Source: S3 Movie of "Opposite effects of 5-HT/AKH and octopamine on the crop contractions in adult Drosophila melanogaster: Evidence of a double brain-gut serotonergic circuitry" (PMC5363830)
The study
The authors apply sugars and neuromodulators to the crop, the sugar-storing sac of the foregut, in adult flies and measure its muscle activity, by electrical recording from one pump (P4) and by video of the contractions of another (P5).

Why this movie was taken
It belongs to a set of movies filmed in different bathing solutions. Here 1 mM serotonin (5-HT) on the crop was replaced with 1 mM ketanserin, a selective antagonist of 5-HT2 receptors. According to the methods, these are wild-type Canton-S males, 3–7 days old, with the abdomen opened to expose the crop; flies were fed 125 nL of 100 mM sucrose with amaranth, a red dye, so red marks the crop contents. Single colour view through a stereomicroscope; no fluorescent marker. Frame interval, duration and scale are not stated, there is no printed clock, and it is unsure whether the solution change itself is included.

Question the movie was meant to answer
Does the crop contract in ketanserin, and if so how often, how strongly and where?

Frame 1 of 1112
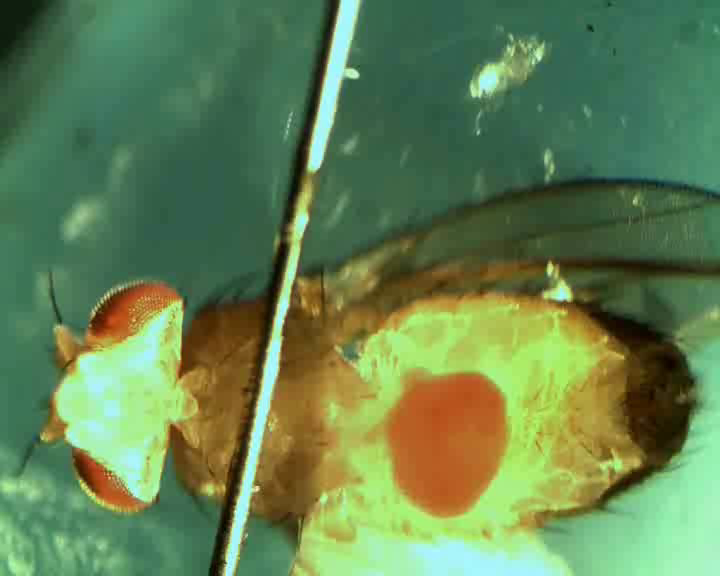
The crop is the foregut's sugar store, a thin-walled blind sac joined to the gut by a narrow duct. A lattice of visceral muscle wraps it; these fibres squeeze the sac, while pumps and valves along the duct determine whether fluid stays or moves toward the midgut. In blowflies serotonin speeds crop contractions (PMC3969292), so the muscle, or the nerves supplying it, probably carries serotonin receptors. Replacing serotonin with ketanserin asks how much contraction continues when 5-HT2 receptors are blocked. Because the swap also removes serotonin, a decline alone would not prove blockade, and at 1 mM ketanserin may also act on other targets.

Here the fly is pinned across the thorax and its abdomen opened, exposing the crop in the front half of the abdominal cavity, plump with amaranth-dyed sucrose. Its wing-facing flank is flattened, leaving a small, pale lobe of sucrose at the thorax-facing end of that flank, while the opposite side bulges. The muscle is probably caught in mid-squeeze on one flank, although one frame cannot rule out a resting shape. No dye is evident outside the sac, so the wall appears intact. Nothing yet shows which solution is present.

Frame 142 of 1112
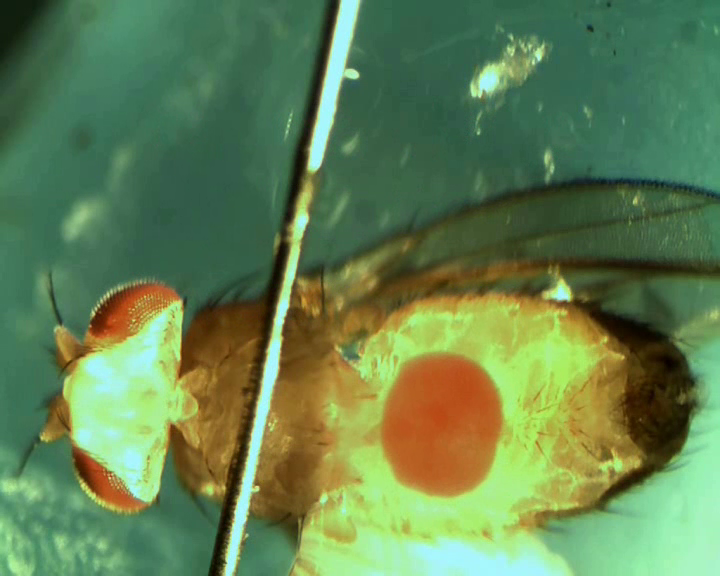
The crop is contracting rhythmically: its two flanks squeeze in alternation, each pushing sucrose toward the other. The flank away from the wing flattens around frames 33, 75 and 113 and the wing-facing flank around 47, 87 and 127, so a full cycle takes about 40 frames and dents the outline by up to a quarter of the sac's radius. In the cycles at 27–55 and 103–133 the dent travels, starting on the away flank near the thorax, rounding the rear and ending on the wing-facing flank. Neighbouring fibres in the lattice are probably shortening in turn. Around frames 73–77 the thorax-facing edge is also drawn in, narrowing the sac along the body axis. The bulge seen at the start has gone, so it was a transient shape rather than a fixed lobe.

The opening caption, "5-HT, then ketanserin", indicates that this is probably the stimulated baseline. The dyed area varies by only about 2%, so the squeezing moves sucrose around within the sac with no obvious net emptying. The front of the head bulges roughly every 33 frames, so the fly is alive, but the nearly still abdominal wall makes crop muscle the cause of the reshaping. Serotonin probably promotes this by raising calcium in the muscle or exciting its nerves, which these frames cannot distinguish.

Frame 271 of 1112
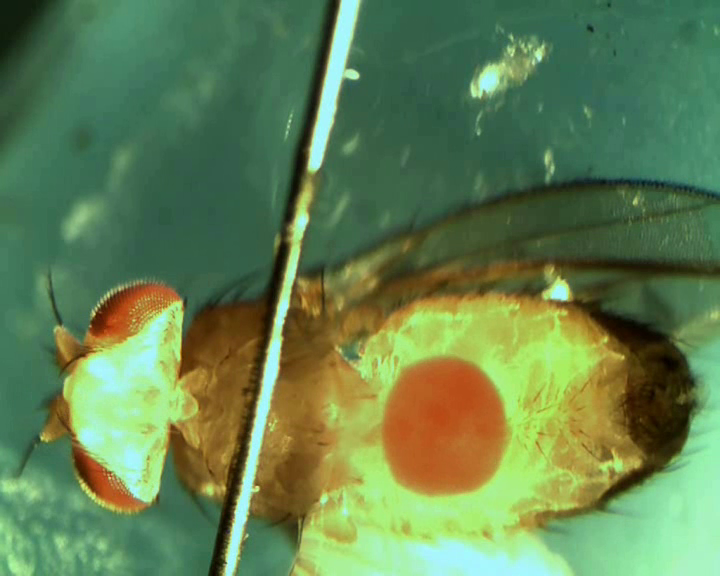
The crop keeps up its alternating squeezes. The flank away from the wing contracts around frames 143, 193, 227 and 265, and the wing-facing flank around 161, 211 and 251, with dents of roughly 12–25% of the sac's radius. From 185 to 213 the dent clearly travels: it begins on the away flank near the thorax, slides to the rear, notches the rear, wing-facing shoulder at 203 and flattens the wing-facing flank by 207. This is a wave of shortening running around the visible outline, not an isolated local squeeze, although no ring pinches the whole sac. Around frame 151 the thorax-facing edge is pulled in beside the duct end and the sac becomes narrow along the body axis, as it did near frame 75.

The last away-flank squeeze, strongest near frame 263, is still easing at 271, so the sac looks nearly round but is displaced toward the wing. The dyed area changes by only about 2%, giving no sign of net emptying, although one view cannot measure volume.

The front of the head bulges forward about every 32 frames, probably a proboscis movement or a pulse of haemolymph pressure. Its timing is not clearly locked to the crop's slower cycle, and it hardly explains a dent travelling around the sac.

Nothing marks a solution change, so this activity cannot yet be assigned to ketanserin.

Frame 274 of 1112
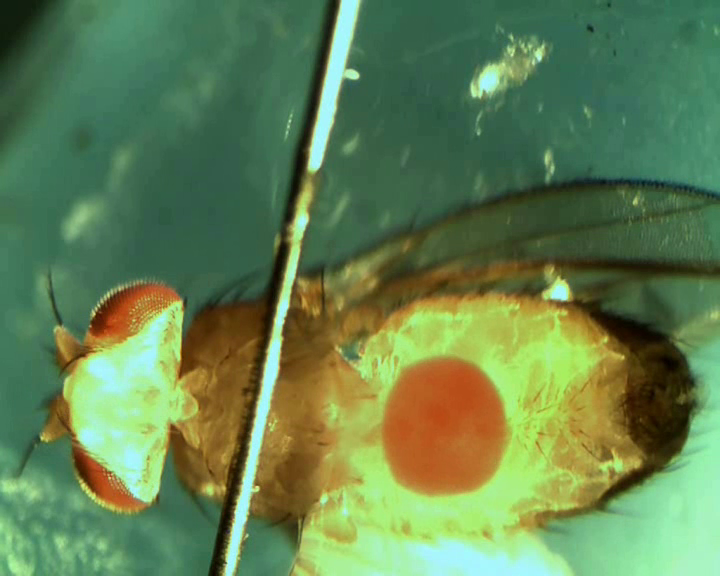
The crop shows no further movement over these three frames, but this is not a pause in the muscle: the movie is repeating a single image here. In that image the flank away from the wing is still slightly flattened and the sac sits toward the wing, as the last away-flank squeeze lets go. Some fibres on that side are therefore probably still under tension, while fluid pressure and the elastic wall push the dent back out.

The dyed sucrose covers the same area as before, so there is no sign of emptying into the duct. Nothing here bears on 5-HT2 blockade; that would need a long quiet period, or weaker or rarer contractions, after a known switch to ketanserin.

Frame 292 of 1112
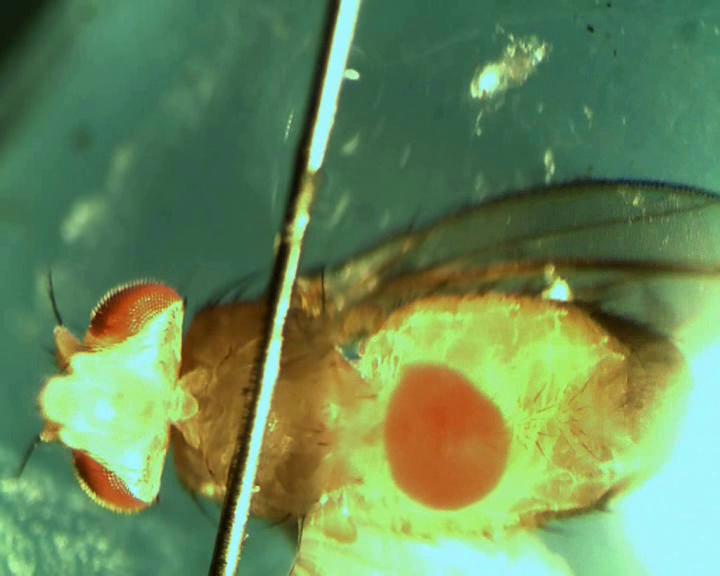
The crop passes from its away-flank squeeze straight into a squeeze of the wing-facing flank. The new dent appears near the thorax by frames 277–279, flattens the flank by 283–287, and has moved to the rear, wing-facing shoulder by 291. Fibres in neighbouring parts of the muscle lattice are probably shortening in turn. This time the wave runs from the thorax toward the rear, opposite to the earlier waves that came onto this flank from the rear, so the lattice can conduct either way. Sucrose is pushed toward the opposite side, where the sac now reaches farther from the wing. The dyed area stays about the same, so there is still no clear sign of emptying.

A bright, out-of-focus object sweeps over the rear of the abdomen and starts to withdraw, probably a pipette or wick exchanging the bath. If so, this may be the start of the switch from serotonin to ketanserin, but contraction now would not show resistance to 5-HT2 blockade, since serotonin must wash out and the drug must reach its receptors. Touch or flow could also stretch the crop and perhaps alter the wave's direction. The front of the head bulges forward again as the flank flattens, as its own rhythm would predict.

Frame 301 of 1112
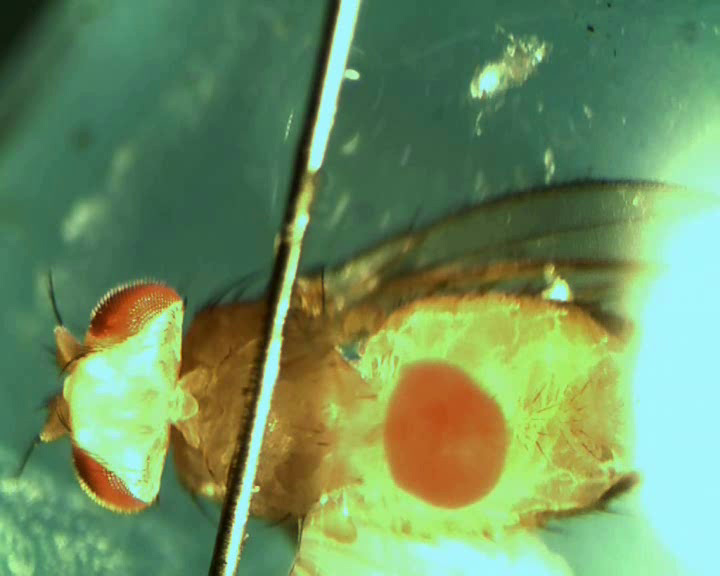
The squeeze at the crop's rear, wing-facing shoulder deepens to a peak and then lets go. The oblique flattening sharpens into a clear notch by frame 297, leaving a blunt lobe at the thorax-facing, wing-side end. By frame 299 the notch has opened out, and the sac is now almost round, with only a faint corner left. A patch of the muscle lattice probably shortened and then relaxed, with fluid pressure and wall elasticity pushing the dent back out. The dyed area recovers, so sucrose was shifted within the sac rather than visibly expelled.

The bright object had not finished withdrawing: it advances again over the rear of the abdomen. The flattening began before this return, so the return did not start the squeeze, though earlier touch or flow could have. The bulge at the front of the head pulls back as the notch opens, so proboscis movement or haemolymph pressure may be linked to crop activity. Whether ketanserin has arrived remains unknown.

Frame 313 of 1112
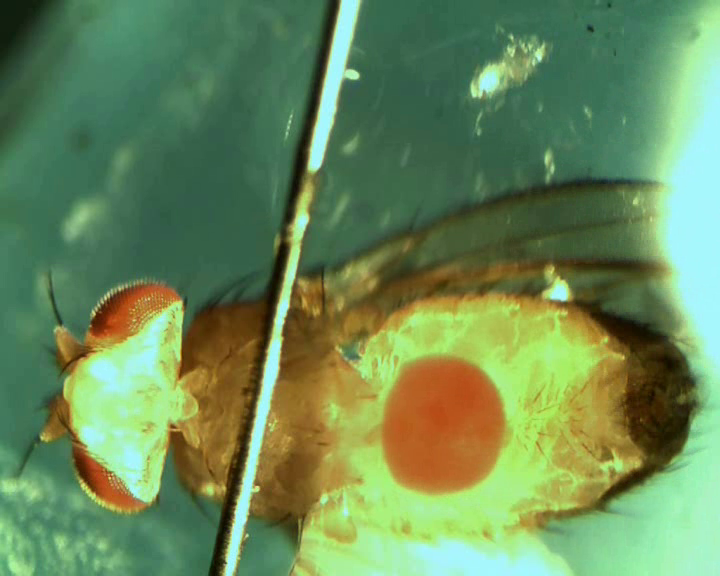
The crop relaxes its wing-facing shoulder and at once begins squeezing the opposite flank. The faint corner at the rear, wing-facing shoulder smooths out over the first few frames. Meanwhile the flank away from the wing flattens at its thorax-facing end by frames 303–309 and then along its length by 313, when its dent is about 17% of the sac's radius. The sac looks nearly circular at the end only because this flank has been drawn in from its outward bulge. Fibres there are probably shortening and pushing sucrose back beneath the relaxing wing-facing wall, so the two flanks are still alternating as before.

The dyed outline ends about 3% smaller, but with no dye visible in the duct, this is more likely the sac becoming deeper toward the viewer than emptying; a small outflow cannot be excluded.

The front of the head stays drawn back between two bulges. The presumed pipette or wick lingers and then draws back, uncovering the intact, dark abdominal tip. The crop is thus still active while the bath may be changing, with no sign yet of lost serotonin drive or 5-HT2 blockade.

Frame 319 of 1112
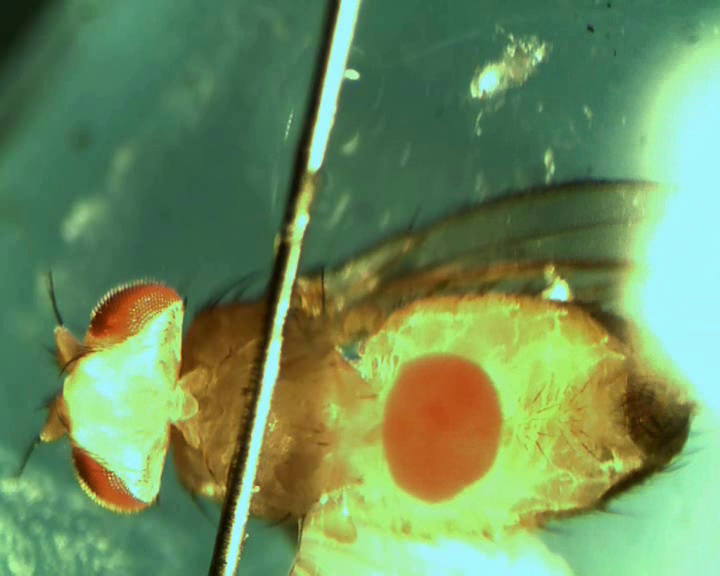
The crop's squeeze of the flank away from the wing continues and moves toward the rear. The dent, earlier nearer the thorax on that flank, now lies at the rear shoulder away from the wing, and the sac becomes narrower along the body axis and longer across it. Fibres are probably shortening in sequence along that flank, pushing sucrose toward the wing side. This is a full-strength squeeze, about 19% of the sac's radius, in the same direction as the earlier waves that rounded the rear. The dyed outline is slightly larger than a few frames before, which supports reshaping rather than emptying.

The shape change appears in a single step between frames 315 and 316, just as the presumed pipette or wick moves back over the abdominal tip. Because the squeeze was already under way, the tool did not start it, and the head and exposed abdominal wall stay still. Crop and object are motionless on either side of this step, so images are repeated and the wave's speed cannot be judged over these frames. The bath's contents remain unknown, so this activity cannot be assigned to ketanserin.

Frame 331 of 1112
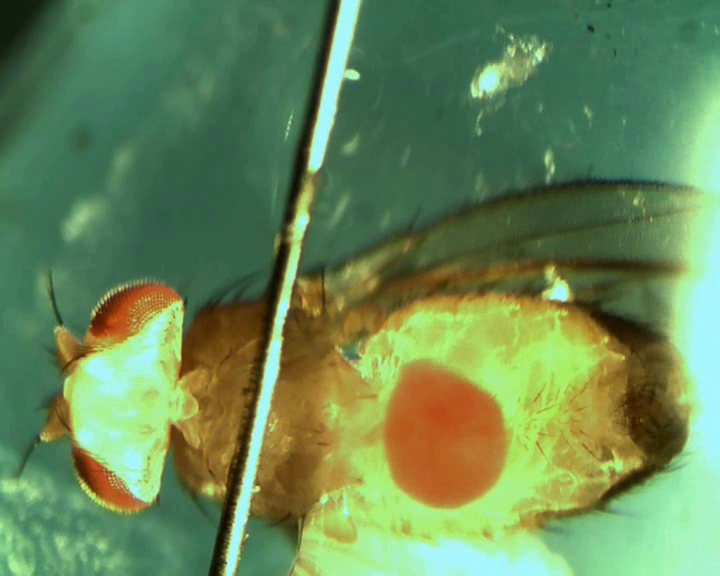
The crop's squeeze rounds the rear and passes onto the wing-facing flank. At frame 321 the rear shoulder away from the wing is still flattened while the rear, wing-facing shoulder begins to flatten; by 327 the wing-facing shoulder is sharply notched and the opposite flank has filled out. By frame 331 the notch has broadened into a slope along the wing-facing side, leaving a blunt corner at the thorax-facing end. Neighbouring patches of fibres are probably activated one after another, so the shoulder is a place the wave passes through, not where it starts. The notch near frame 297 lay at the same shoulder but arrived from the thorax end, so the site is deep in both directions.

The dyed area changes little, so sucrose is again mainly shifted within the sac. The front of the head bulges forward during the notch and retracts by frame 331, but such bulges recur about every 32 frames whatever the crop is doing, so this is weak evidence of a link.

The presumed pipette or wick advances, then withdraws while the crop remains deformed, so direct pressure is an unlikely cause; flow or stretch could still contribute. Ketanserin's arrival remains unconfirmed.

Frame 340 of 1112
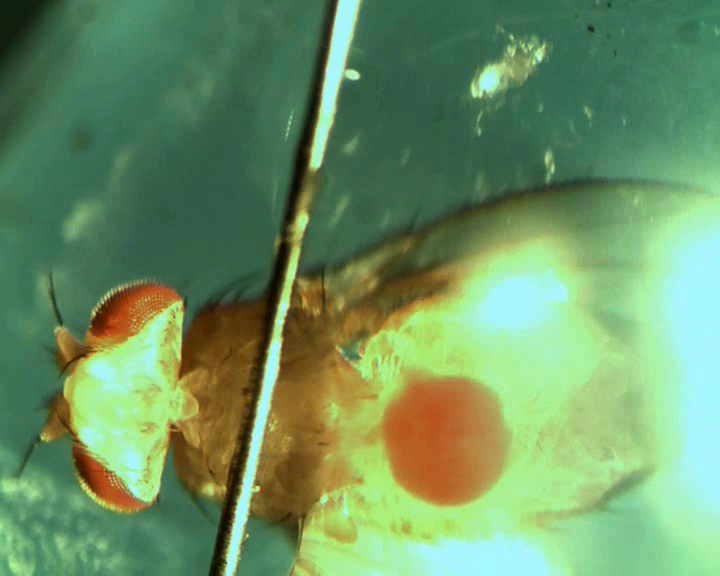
The crop's squeeze moves along the wing-facing flank toward the thorax and is at full depth as the view clouds over. The sloping wing-facing side persists through frame 333. By frame 335 the rear shoulder has refilled and the dent lies along the flank, about a quarter of the sac's radius deep, leaving only a narrow, pale nub of sucrose at the thorax-facing corner. The flank is still flat at 339, and the sac sits well away from the wing. The first fibres to shorten have relaxed while neighbours nearer the thorax are still active, completing a contraction wave that ran from the opposite flank around the rear. Passive refilling from the rear could produce part of the same sequence, but the flattened flank needs continued tension.

The dyed area shows no clear loss beyond the glare, so sucrose has probably flowed back under the relaxed shoulder. The presumed pipette or wick reaches well over the rear abdomen only by frame 339, after the dent had formed, so that sweep did not cause it. Whether 5-HT2 receptors are blocked yet remains unknown.

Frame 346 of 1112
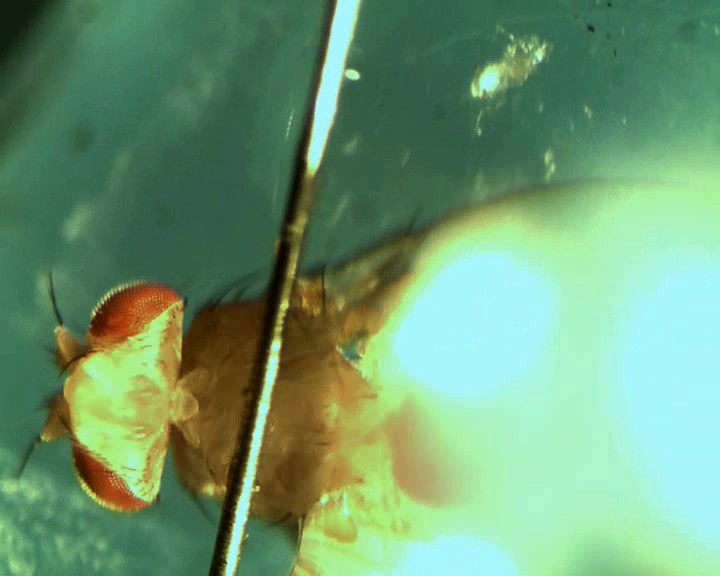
The crop is still squeezing its wing-facing flank when it disappears from view. Through frame 343 that flank remains flat, with a pale nub of sucrose left at its thorax-facing corner, and the sac is displaced away from the wing. These images repeat the view at frame 339, so the dent cannot be said to have been held for that long.

By frame 344 the presumed pipette or wick has moved forward over the crop itself, hiding everything but part of the thorax-facing edge on the side away from the wing. That edge is close to where it was, so the sac has not been pushed far or emptied outright. The missing dyed area is therefore covered, not lost, and the end of this squeeze goes unseen.

The tool's closeness to the crop strengthens the case for a bath exchange, but no liquid is visibly delivered or removed. If ketanserin is arriving, it must still displace serotonin and reach its receptors, while flow or touch could stretch the muscle. Activity just after this should be read cautiously.

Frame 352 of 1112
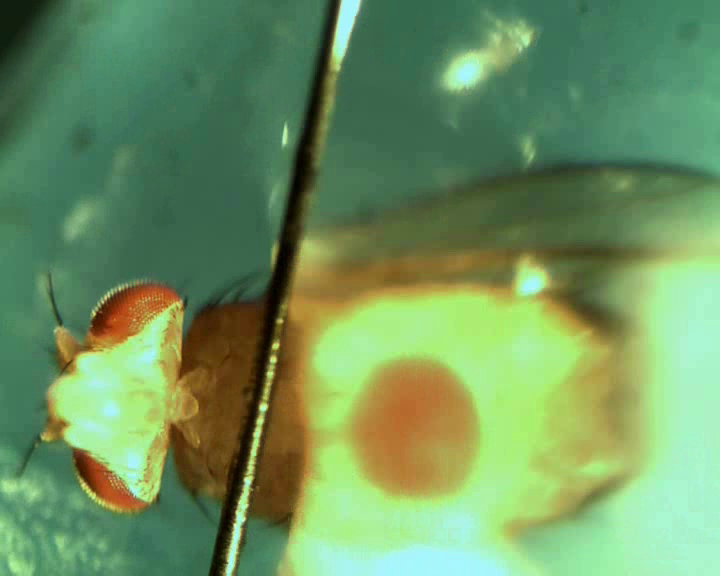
The crop is intact and nearly round when it comes back into view, and the dent that had flattened its wing-facing flank has gone, so that squeeze ended under cover and the muscle lattice is now probably slack or only evenly toned. Through frame 351 only its thorax-facing edge shows, and that edge looks almost unchanged, although these images may be repeats. Another squeeze on the hidden flank could have come and gone.

By frame 352 the tool has drawn back to the rear of the abdomen, and the crop, wing and thorax border all look shifted and blurred together. This probably means the liquid surface over the fly has changed, bending the light, so the crop's apparent size and position cannot be used to judge contraction or emptying. It is the best evidence so far for bath exchange, but does not distinguish serotonin removal from ketanserin addition.

The front of the head bulges forward from frame 347 and stays out while the crop appears round at frame 352, which shows that a bulge does not by itself deform the crop. It may be part of the head's own rhythm or a response to handling.

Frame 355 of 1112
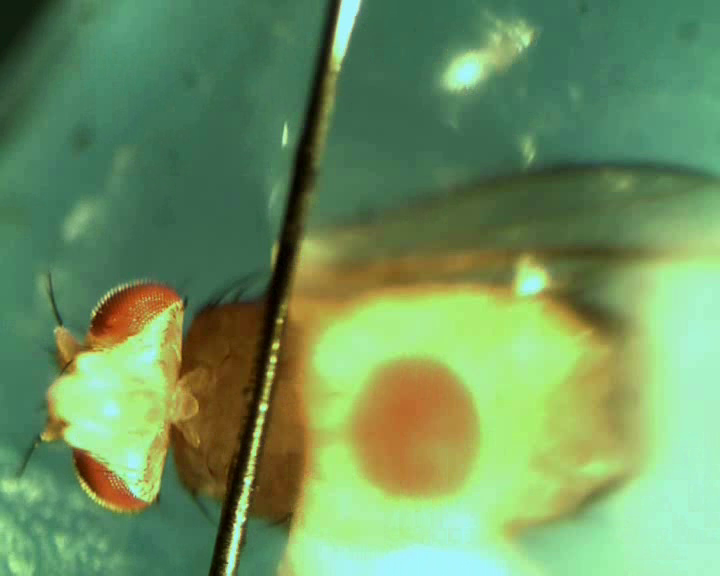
The crop shows no visible contraction over these three frames: it stays nearly round, with the same smooth edge, size and position, and no patch of the muscle lattice dents its wall. The head bulge and the tool at the rear of the abdomen are equally unchanged, so these are probably repeats of one image and not evidence that the muscle has paused.

A faint strand spans the gap between the thorax and the crop, where the duct would be expected, but the view is too blurred to identify it or to tell whether dyed sucrose is inside. The sac remains well filled, with no sign of emptying. If the bath has just been exchanged, this moment says nothing yet about losing serotonin or blocking 5-HT2 receptors; the useful test is whether the rear, wing-facing shoulder, which squeezed repeatedly before, does so again once the view clears.

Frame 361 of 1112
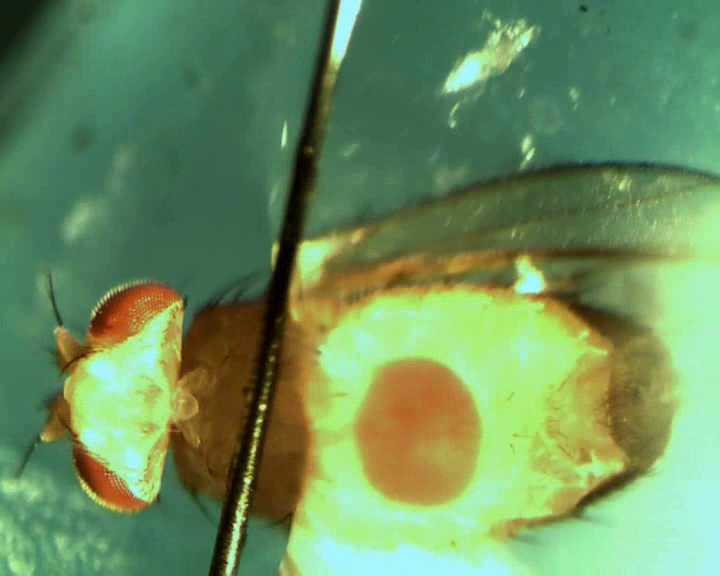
The crop keeps its sucrose and fills out slowly instead of squeezing. The flank away from the wing moves outward, so the sac lengthens across the body axis by about 7% between frames 353 and 361 while its other dimension hardly changes. Muscle on that flank is probably letting go, although sharper focus and a settling liquid surface could account for part of it. The thorax-facing end now shows a blunt angle where a strand, probably the duct, joins the sac; blur may have hidden it before. The rear, wing-facing shoulder and the flank beside it, which dented repeatedly before, stay smoothly curved, so no squeeze is visible. There is no sign of dye leaking or of net emptying.

The presumed pipette or wick withdraws and the abdominal tip, bristles and wing veins sharpen, so the liquid surface is probably settling after handling. The front of the head pulls back between frames 355 and 356 without a crop squeeze. If ketanserin has been added, early loss of serotonin drive would fit this calm, but so would an ordinary pause, and the interval is too short to choose.

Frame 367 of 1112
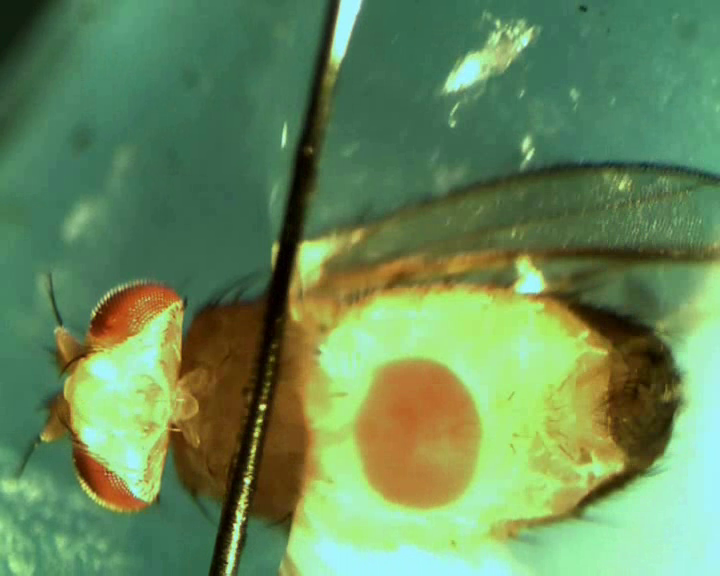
The crop holds its shape and its sucrose: the mild angle at its thorax-facing end persists, and the rear, wing-facing shoulder stays smoothly rounded, with no notch forming. A corner that stays put fits weak steady tension in a few fibres, or simply the resting shape of the partly filled sac where it narrows toward the duct, better than a passing contraction. The dyed area is essentially unchanged, so nothing suggests emptying.

The only real change is that the presumed pipette or wick pulls away in one step between frames 363 and 364, uncovering the dark abdominal tip. The crop neither dents nor shifts as it goes, so this withdrawal does not visibly provoke the muscle. The head is still too. Images on either side of the step are nearly identical and probably repeated, so this interval contains perhaps two independent views of the crop. That is too few to tell a pause from lost serotonin drive or 5-HT2 blockade.

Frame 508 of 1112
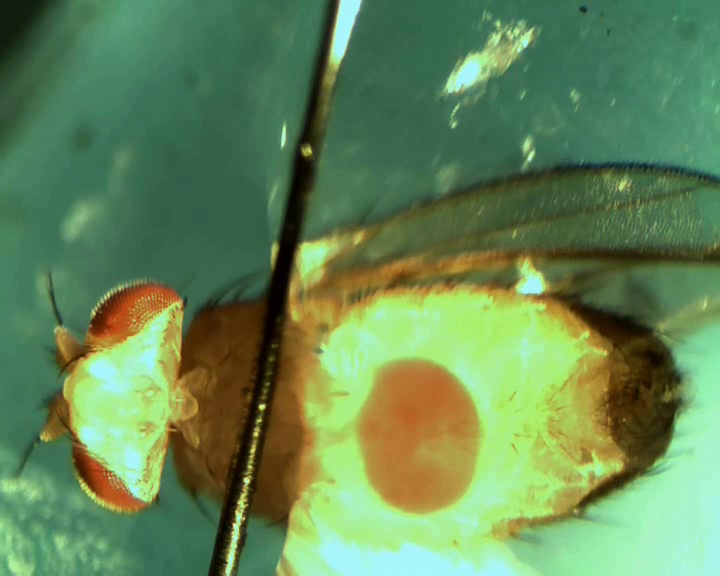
The crop has stopped squeezing, the longest quiet so far. Neither flank dents at any point, and apart from slow drift the outline varies by less than 1% of the sac's radius, against dents of 12–28% before the exchange. At the earlier pace of one full cycle about every 40 frames, three or four cycles should have fallen in this stretch. Over the first 40 frames or so the sac finishes lengthening across the body axis, probably as its wall relaxes or the liquid settles, and it then holds a steady oval about a quarter longer across the body than along it. The mild thorax-facing angle, where the probable duct joins, persists throughout, which favours a resting shape over active tension. The dyed area hardly changes, so sucrose stays stored without visible emptying.

The fly itself is still active: the front of the head bulges forward near frames 379, 411, 449 and 485 and retracts each time, a rhythm of about 35 frames, while the crop stays undeformed. Head movement therefore does not deform the crop, and general death or paralysis cannot explain the calm.

Because this follows the probable bath exchange, it fits lost serotonin drive, 5-HT2 blockade, or both.

